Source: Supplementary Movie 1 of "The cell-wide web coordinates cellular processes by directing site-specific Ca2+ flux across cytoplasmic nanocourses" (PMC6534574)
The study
The authors isolate single smooth muscle cells from the pulmonary arteries of adult male rats, load them with a calcium dye, and use confocal imaging to ask where calcium changes inside the cell, at rest and after drugs.

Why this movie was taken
It is part of the basic description of unstimulated cells; no drug is mentioned for it. One freshly isolated cell, loaded with Fluo-4 (brighter when calcium is higher), is shown as a single deconvolved confocal section. Pseudocolour gives relative Fluo-4 intensity in arbitrary units, apparently from black and blue-purple (low) through red and orange to yellow-white (high). The authors set the fluorescence of the nucleoplasm to zero, so it appears black; the nucleus is not outlined, and not every dark patch need be nucleus. Calcium imaging was at 22 °C, about one frame every 2 s (0.5 Hz) according to the paper; no clock or scale bar is printed. 24 frames.

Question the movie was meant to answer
How is the calcium signal distributed across a resting cell, and does it change over time, and where?

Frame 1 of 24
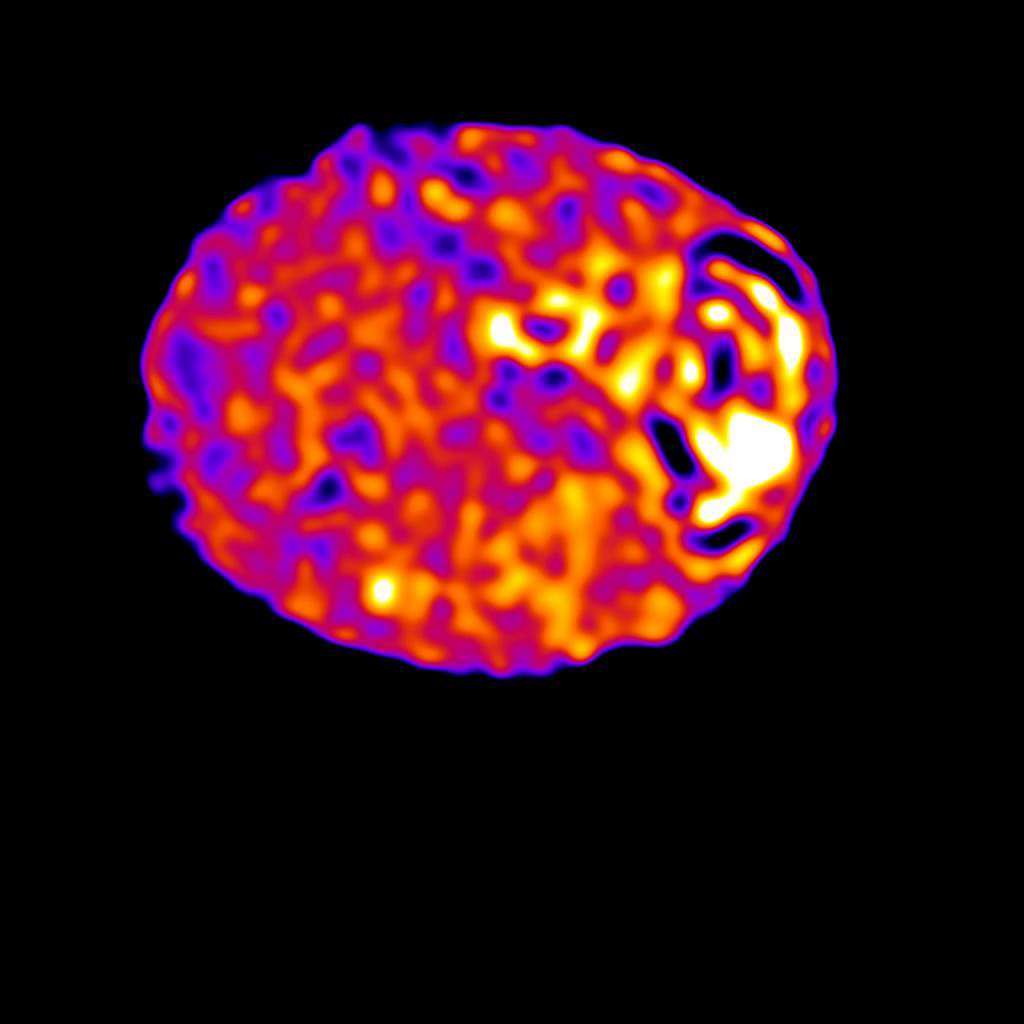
This is a single pulmonary artery smooth muscle cell, the contractile cell type that sets vessel diameter. It normally keeps cytosolic calcium low, with pumps moving the ion out across the plasma membrane and into the sarcoplasmic reticulum (SR). From other work, calcium released through SR ryanodine and IP3 receptors can act locally, near the membrane, contractile filaments, mitochondria or nucleus, so where it rises matters as much as how much. Fluo-4 reports free calcium here, and the movie asks whether an undrugged cell has a stable calcium pattern or local changes.

At this moment calcium signal is unevenly distributed. Most of the cell carries a moderate, mottled Fluo-4 signal, while one end holds a saturated patch with bright curved bands around it, and a bright, partly ring-like group lies nearer the cell centre. An isolated bright spot sits far from both. This could reflect calcium held high beside densely packed SR, but dye trapped in organelles could look similar, and one frame cannot separate them. The dark slots bordering the bright patch may be nucleoplasm, zeroed by the authors, or organelles excluding dye; deconvolution can also deepen such gaps and sharpen noise into mottling. Spots that persist or flicker over successive frames will be more informative.

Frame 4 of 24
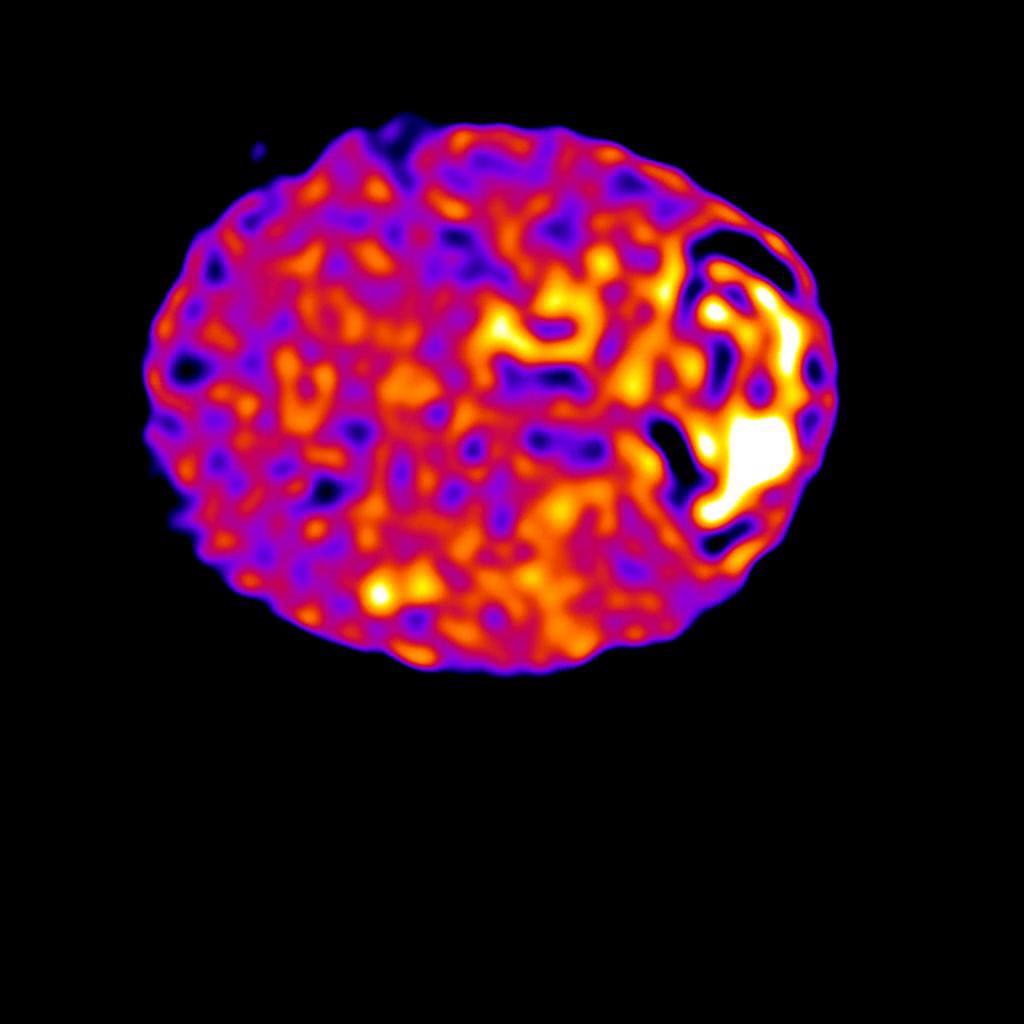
Over about 6 s, the resting cell keeps its main calcium pattern in place: the saturated patch, the curved bands beside it and the dark slots between them barely move. This persistence argues against chance noise and suggests that fixed structures shape the signal, such as anchored SR with release sites facing narrow spaces, though dye held in organelles would be just as stable. The central group stays put but is more changeable, dimming from near-saturated and shifting from a broken ring to a hooked band, which could mean release there varies. Moderate signal joins it to the bright end in the first three frames and weakens in the fourth. The isolated spot also persists, and a neighbour brightens by the second frame and stays bright.

In the rest of the cytoplasm, a little over half of the mottled pattern recurs from frame to frame while the remainder changes each time, so much of the mottle is fixed too, under a flickering grain. Brief local release could add to that grain, but sparks in another artery's muscle rise and half-decay in about 20 ms each (PMC3170618), so 2 s sampling cannot follow them, and deconvolved noise could look the same. Average signal falls by about 9%, perhaps from bleaching. No wave crosses the cell, and it does not visibly shorten.

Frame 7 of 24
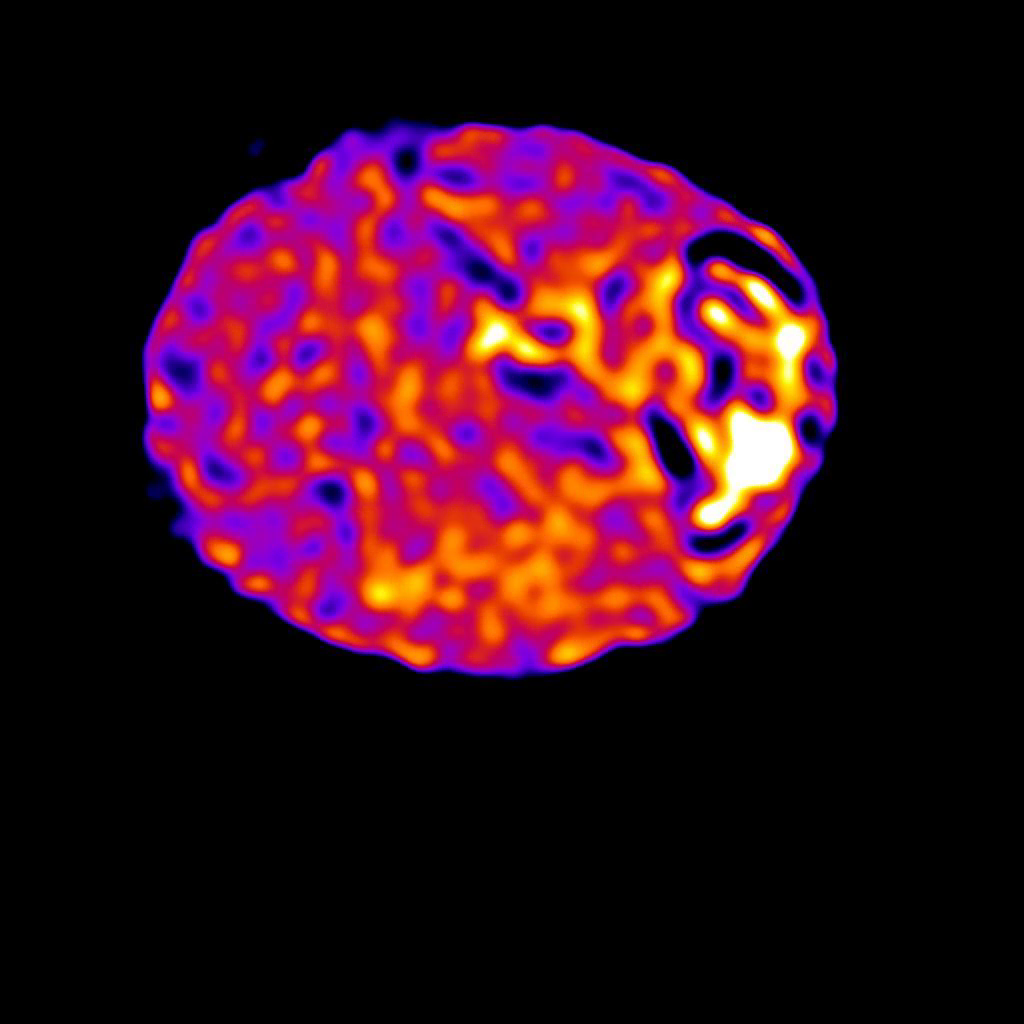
The resting cell holds its uneven calcium pattern for another 6 s or so, while signal strength at some fixed sites varies. Free calcium and mobile dye normally spread over a micrometre or so in well under a second. Steep edges around the saturated patch and its dark slots therefore suggest continuous local release balanced by uptake, membrane barriers, or dye held inside organelles, although deconvolution also steepens edges. Because the patch is saturated, changes within it would be hidden.

The isolated pair now fades: the neighbour loses its brightness first, then the original spot dims, so the neighbour did not stay bright as it had seemed earlier. Whole-cell brightness hardly changes here, so general bleaching does not explain the drop. Local release may be easing, but the fall is only a little over twice the usual frame-to-frame change of any spot in the cytoplasm, so noise or slight focus drift is not excluded. The central group's hook closes toward a ring, and the moderate link to the bright end, broken at first, returns in the last two frames as in the opening frames. No wave or shortening is visible.

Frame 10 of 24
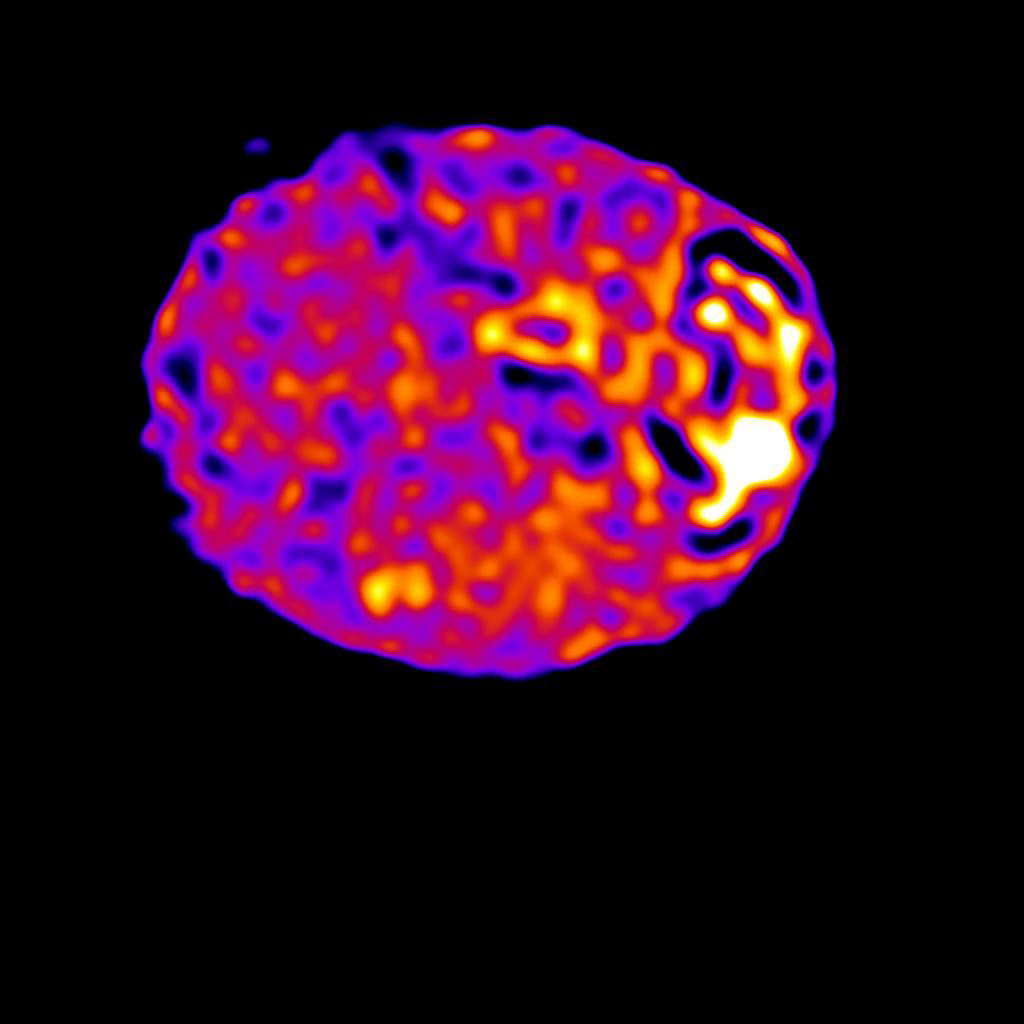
The resting cell keeps its calcium hotspots at the same sites for another 6 s or so, with their strength fluctuating on top of a slow general decline. The isolated spot returns to saturation for a single frame and then dims again, with its neighbour distinct again beside it. Irreversible bleaching cannot explain that rebound. A pulse of release from anchored SR could, but so could small focus shifts or noise, and a one-frame peak does not show recovery.

The central group now forms a closed ring around a dim core, perhaps SR wrapped around an organelle that excludes dye. Its corners brighten out of step, which a uniform change in illumination would not produce but independent noise at each corner would, before the near-saturated one falls in the last frame. The link to the bright end weakens again, so it comes and goes. Average signal across the cell falls by about 9% over this interval, from bleaching or calcium removal, and no wave or contraction follows.

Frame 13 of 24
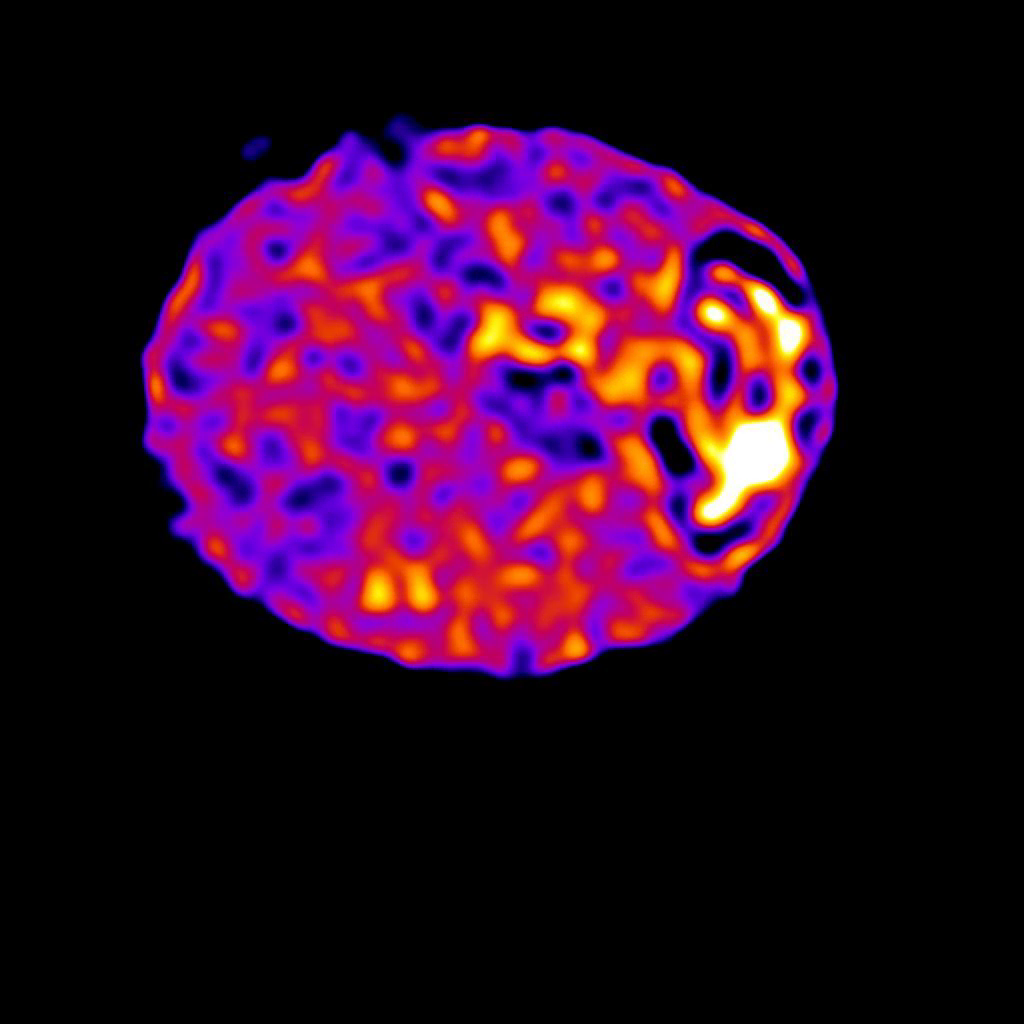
The resting cell keeps calcium signal concentrated at the same few sites, while each site's brightness varies about as much as any spot in the plain cytoplasm. In the central group, the outer corner farthest from the bright end nears saturation for two frames and then dims, and the ring around the dark core opens, closes and opens again at one side. The earlier closed ring was therefore only one of its states. Unequal release along anchored SR could explain this, but so could noise at a weak stretch of a fixed, dye-holding structure, and the size of the changes does not favour release.

The isolated pair looks like two sites: one fades while the other stays bright, then both are bright and clearly separate. Being out of step is not by itself evidence of separate control, because unconnected spots of cytoplasm this far apart also vary independently. Moderate signal again joins the central group to the bright end, so that link recurs at the same place. The remaining cytoplasm becomes slightly dimmer, with no wave or shortening, so any release stays local.

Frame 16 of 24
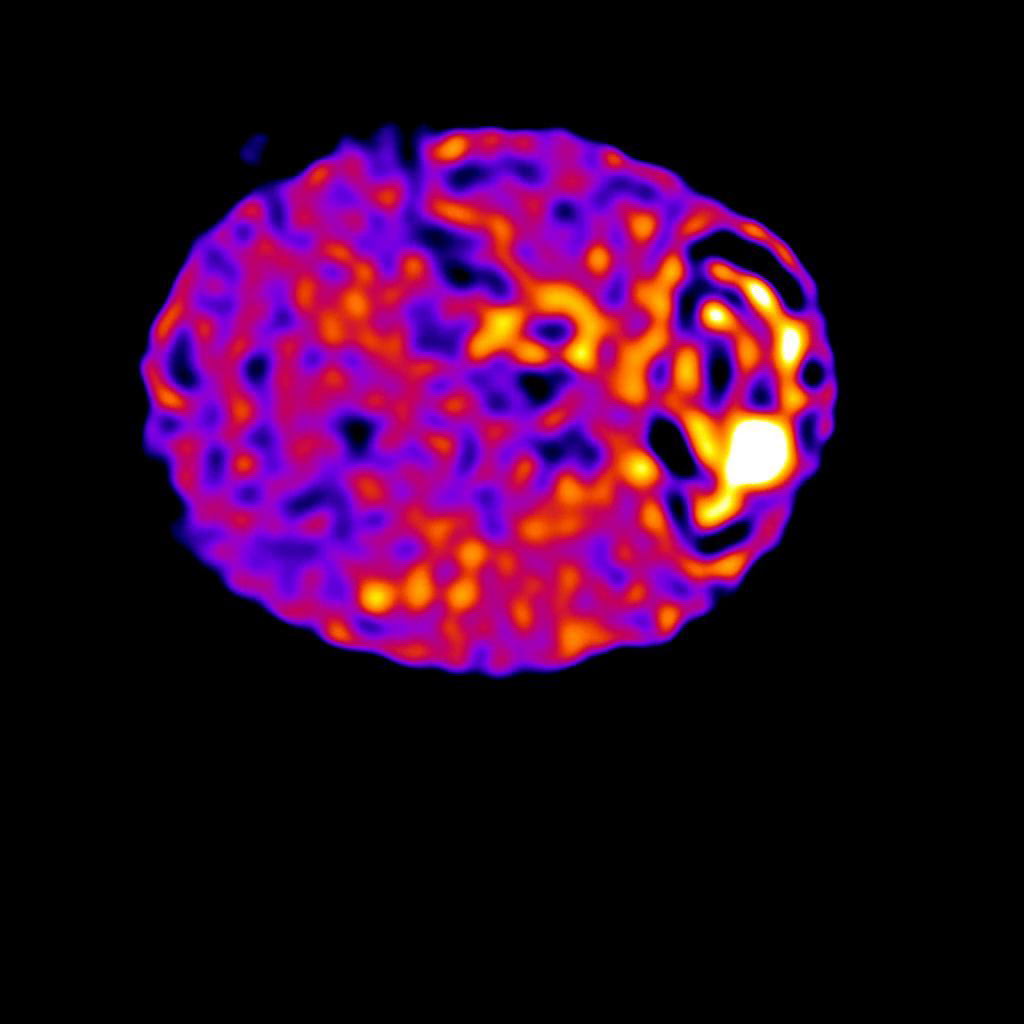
The resting cell still holds its strongest calcium signal at the same anchored sites, but the frame-to-frame variation is not confined to them: plain cytoplasm flickers by a similar amount. In the central group, the break in the ring moves: the upper arc splits and rejoins, while the side facing away from it thins and stays weak for two frames. The dark core holds its place, so the structure is fixed. Uneven release along it is possible, but cell-wide flicker acting on its thin stretches would also move the break. A dark pocket beside the group also persists while changing outline, perhaps an organelle or nucleoplasm, or a gap deepened by deconvolution.

The moderate link to the bright end weakens again, so it looks intermittent rather than like a lasting calcium path. One isolated spot stays bright as its partner dims and partly recovers. At the saturated patch, the narrow tail falls just below saturation in the last frame; a single dip could be flicker. There is still no wave or shortening.

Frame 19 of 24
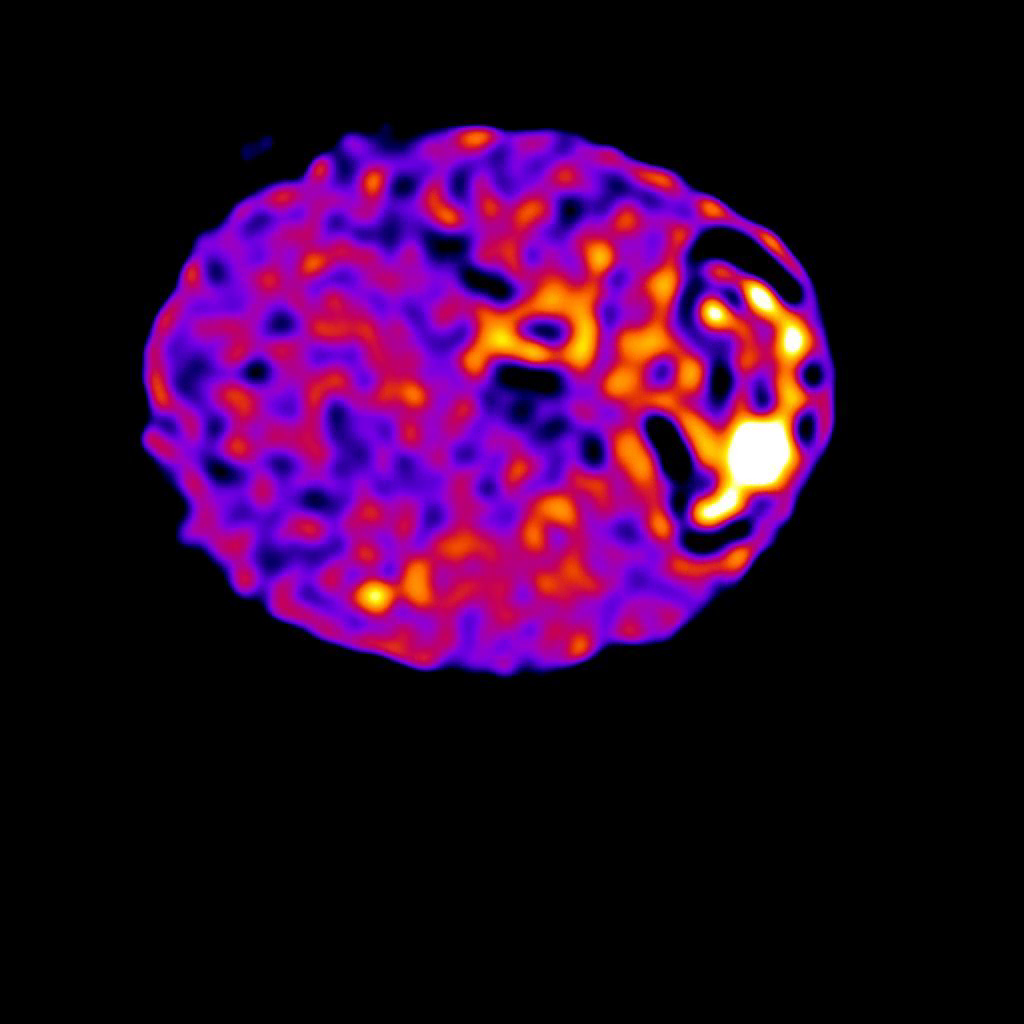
The resting cell keeps the same calcium pattern, so what persists is probably the architecture, with signal varying along it. In the central group, the ring thins at its upper join, then opens at its lower corner as the upper join fills, and finally closes around the unmoved dark core. The saturated patch's narrow tail returns to saturation, slips just below it for one frame and returns again, so these dips are brief and repeated.

Between the central group and the bright end, signal around another dark spot forms a smaller ring that grows clearer over three frames. It had been ring-like several times before, so this is a recurring shape rather than a new one, perhaps SR around an organelle. A spot beside the nearby dark slot instead fades steadily into a dimmer band. The dark pocket beside the central ring lengthens and sharpens along its edge. An organelle could do this, but deconvolution undershoot beside bright signal, deepening as the cell dims, is equally plausible. The isolated pair still fluctuates, and no wave or shortening follows.

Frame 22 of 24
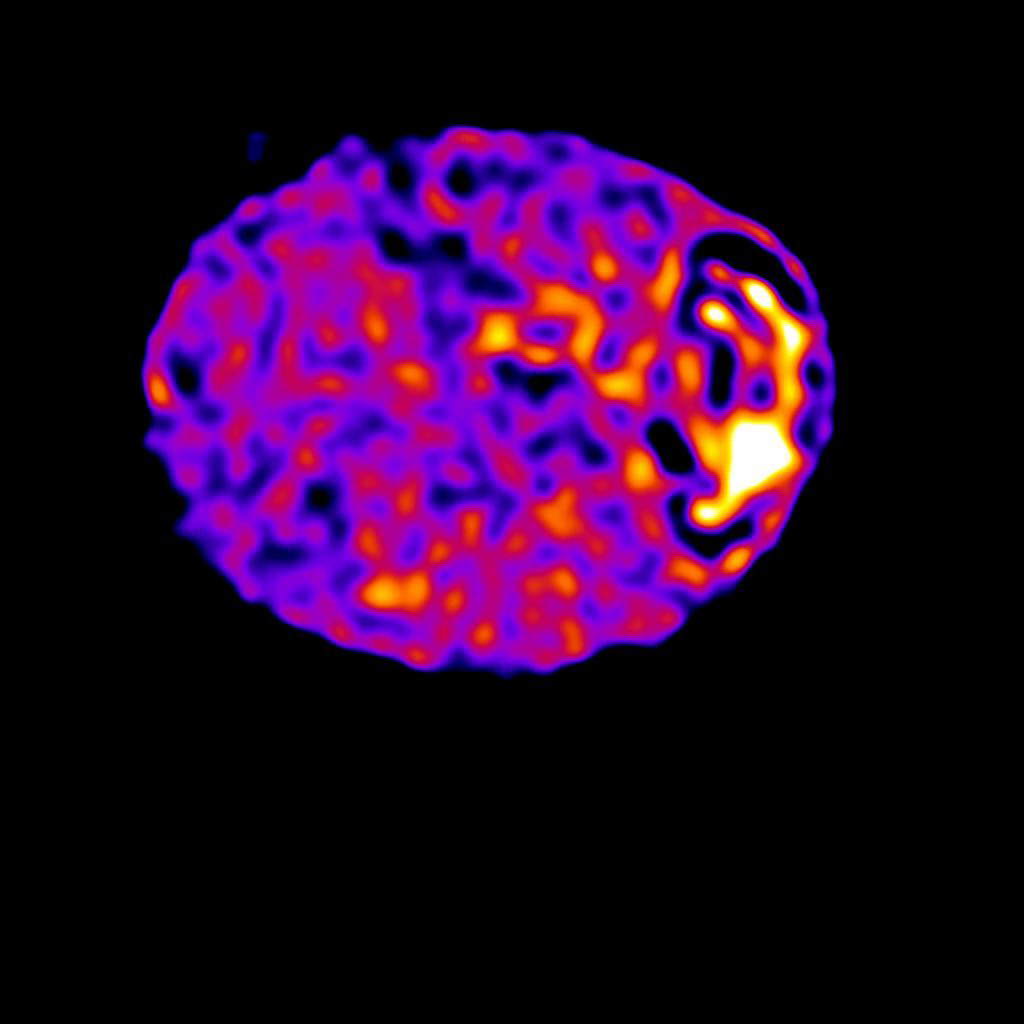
The resting cell keeps its calcium hotspots anchored, while the finer links between them come and go. In the central group, the upper join of the ring weakens and then opens over two frames while the opposite corner stays bright. In the last frame the lower arc also thins, leaving separate pieces around the unmoved core. Uneven release along fixed SR would explain this, as would noise on thin, dye-filled membranes. Near the bright end, the smaller ring opens and breaks into spots. With flicker this large across the whole cell, such a break does not count for or against SR wrapped around an organelle there.

The central ring's inner corner joins a brightening neighbour toward the bright end for two frames, so that link is again intermittent. The saturated patch's tail shows its deepest dip so far, then recovers over two frames. The isolated pair dims, then brightens as one merged patch. The dark pocket beside the ring stays centred in one place. Only its edge reshapes every 2 s, as expected from flicker, so this cannot tell an organelle or nucleoplasm from deconvolution undershoot. No wave or shortening follows.

